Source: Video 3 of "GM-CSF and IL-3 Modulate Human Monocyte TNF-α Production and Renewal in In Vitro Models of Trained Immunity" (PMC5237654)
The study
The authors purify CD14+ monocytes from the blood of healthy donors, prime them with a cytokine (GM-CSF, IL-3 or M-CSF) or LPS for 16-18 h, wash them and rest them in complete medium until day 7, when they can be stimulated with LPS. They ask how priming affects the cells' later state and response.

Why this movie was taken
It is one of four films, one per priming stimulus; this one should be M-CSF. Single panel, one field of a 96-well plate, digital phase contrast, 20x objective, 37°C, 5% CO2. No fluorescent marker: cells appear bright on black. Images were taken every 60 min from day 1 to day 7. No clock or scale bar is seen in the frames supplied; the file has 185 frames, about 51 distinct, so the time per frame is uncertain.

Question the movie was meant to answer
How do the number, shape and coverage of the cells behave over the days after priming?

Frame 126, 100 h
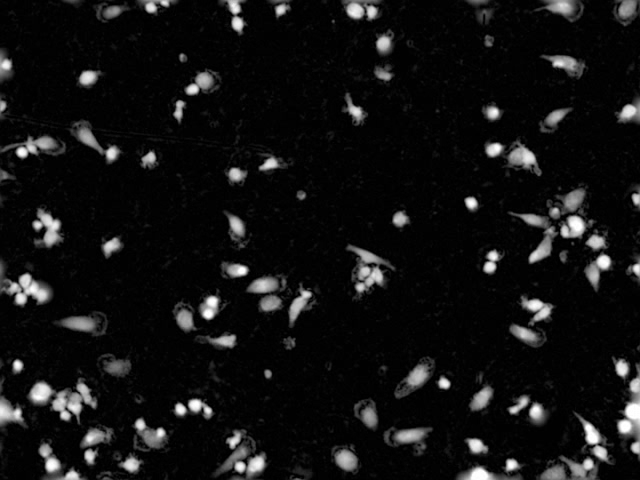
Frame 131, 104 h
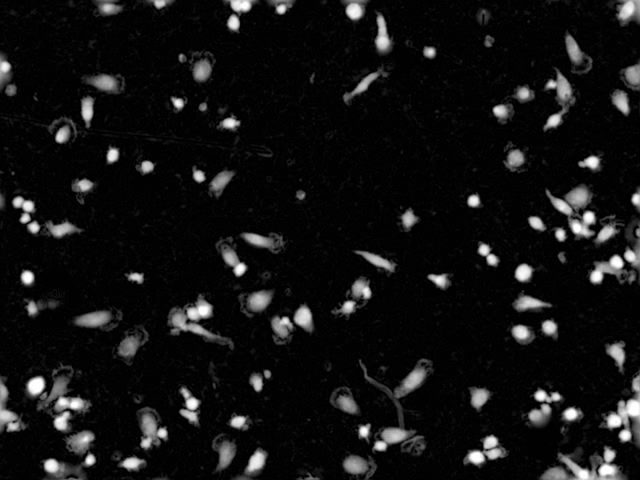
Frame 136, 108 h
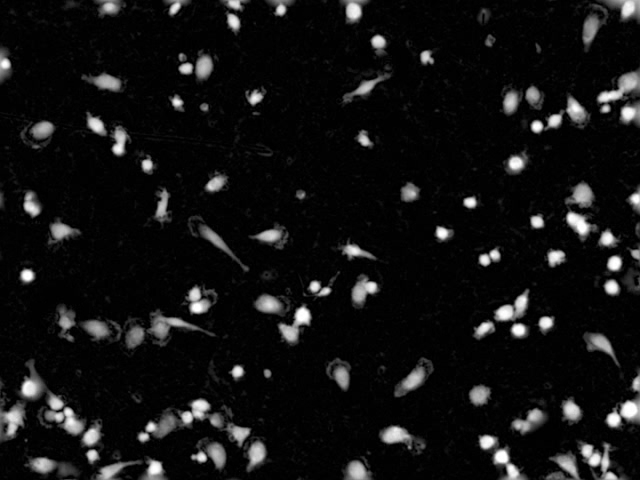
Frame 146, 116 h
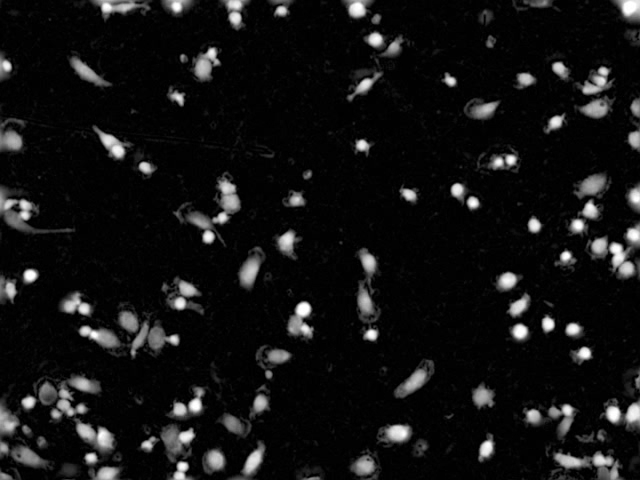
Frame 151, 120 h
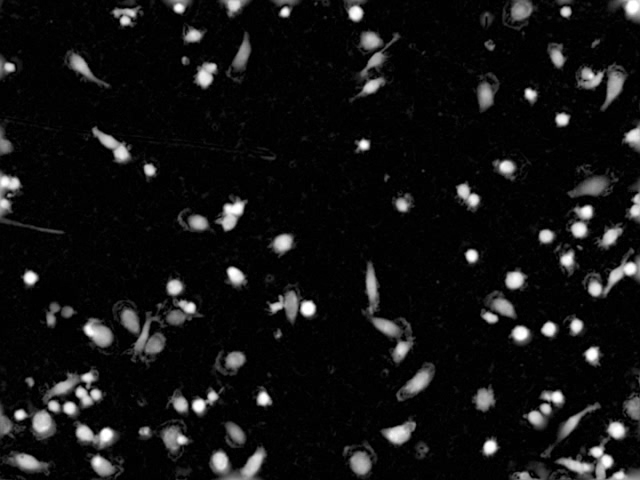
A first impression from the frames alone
A polarised cell keeps its place and diagonal axis for nearly two days. A teardrop with a ruffled end is seen near the same spot and along the same diagonal from about 98 h to 144 h. The notes say twice that it failed to move, but not that this lasts to the end. Other teardrops change front or pull in their tails within 4-8 h. A persistent front with almost no displacement suggests that protrusion is balanced by retrograde flow or by a rear that does not release, or that the cell is held by the substrate. It shows that a motile-looking shape cannot be read as migration in this culture. Identity between images is inferred from position and orientation.

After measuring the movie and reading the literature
One crawling macrophage stops and stays put
One immune cell crawled in, stopped, and then kept the same spot and direction for about the last 40 hours of the film, while its broad ruffled front faded and nearly all other elongated cells moved or turned.

What cannot be settled comes first: the film has no viability, actin or adhesion marker and only 37 distinct images, nominally 4 h apart. Cause, retrograde flow and live or dead state are untested.

What is seen is one cell. In frames 111-121 a macrophage with a broad veil, judged by continuity to be the same cell, moves up-right into the spot. From about frame 126-131 it stops. The stage then wanders by about 6-7 px and returns, equally in all four films and in a debris ring beside the cell. With this removed, the centre stays within about 5 px for frames 131-181 and 1.5 px for 151-181, and the axis between -39 and -52 degrees. All 11 consecutive image pairs correlate at 0.93-0.99, with 1 px total displacement. A succession of cells is very unlikely.

It is exceptional here. Of 26 elongated objects at frame 126 only this one keeps its image to the end; of 26 at frame 131, two keep place and axis, and the second visibly remodels both ends. In the GM-CSF and IL-3 films 0 of 39 and 0 of 74 do so from frame 126; the LPS case passing the image test is an inert clump. With one field per treatment, no treatment effect is claimed.

The persistent ruffled front is not confirmed. The broad veil becomes a thin rim by 126-151 and is not seen from about 161, while neighbours still carry veils at frame 181. However, the tip does not retreat: the end narrows and fills at nearly constant length. So the front is lost as a ruffle, not as an extension.

I favour, at about 50%, a cell that arrested and became inactive, quiescent or failing. Its body changes little more than inert objects do. Against this, it does not round up, bleb or lose phase signal, its ends change more than its body, and coverage in this field rises although the paper's M-CSF curves mostly fall after day 4. A living cell that does not release its base is a close rival at about 38%. Balanced protrusion and flow is unlikely but not testable.

The caution that shape is not migration holds for this cell, but extends no further: most elongated objects here fail to stay in place. The paper reports number and coverage only. The nearest opened work concerns rear release and adhesion in monocytes and macrophages. Interest is low to modest.

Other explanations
1. Living, adherent cell whose rear or base does not release, with weak edge activity: about 38%. For: stays spread, dense and full length; larger change at its ends; the second spindle (369,86) is fixed yet visibly remodels both ends. Against: rim lost, outline nearly static.
2. Persistent protrusion balanced by retrograde flow: about 6%. For: tip position constant, rim at 126-151. Against: rim not seen from about 161. Needs fast actin imaging; 4-h steps cannot test it.
3. Held by a plate feature: about 4%. No line or fibre is seen beneath it; smaller features not excluded.
4. Successive cells at one spot: about 1%. 11 of 11 steps correlate at 0.93 or more with 1 px displacement.
5. Repeated frames, fixed camera pattern or debris: about 1%. Surroundings change each image; it moves with plate drift and arrived as a ruffled cell.

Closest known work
Nearest opened: PMC4848558 (passages), primary human monocytes on flat surfaces; ROCK or Rho inhibition causes long trailing ends, and macrophage adhesion is said to be stronger. Same: rear release and adhesion bear on translocation of polarised cells. Differs: those cells keep moving; no multi-day arrest.
PMC4594015 (opened passages), review: HIV Nef stabilises podosomes, raises adhesion and lowers 2D motility of human macrophages. Same: strong adhesion can slow macrophages. Differs: infection, population level.
PMC4342038 (opened passages), mouse macrophages: elongation and ruffles accompany faster migration. Differs: cells, time scale, direction of association.
PMC3245220 (abstract only): M-CSF promotes monocyte survival.
Left as new: only the single-cell record of arrest with a kept axis for about 40 h. The keyword searches cannot establish absence in print.

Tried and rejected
Apparent movement of up to about 11 px was stage drift. Median-image registration failed for several images and was replaced by local patch voting. Nearest-centroid chains alone give false residents in crowded films, so image correlation and axis limits were added. My earlier wording that the cell withdrew its front was narrowed: the rim is lost but the tip does not retreat. My comparison with inert LPS objects was also too clean: two of five checked keep correlation at 0.93 or above, while others dip to 0.33-0.84, and one shows residuals up to 0.51 late on. The debris template was unreliable when covered (r below 0.7); high-score frames only were used. A general claim about elongated cells was rejected: 12% of elongated-object steps exceed correlation 0.9, against 14% for others.

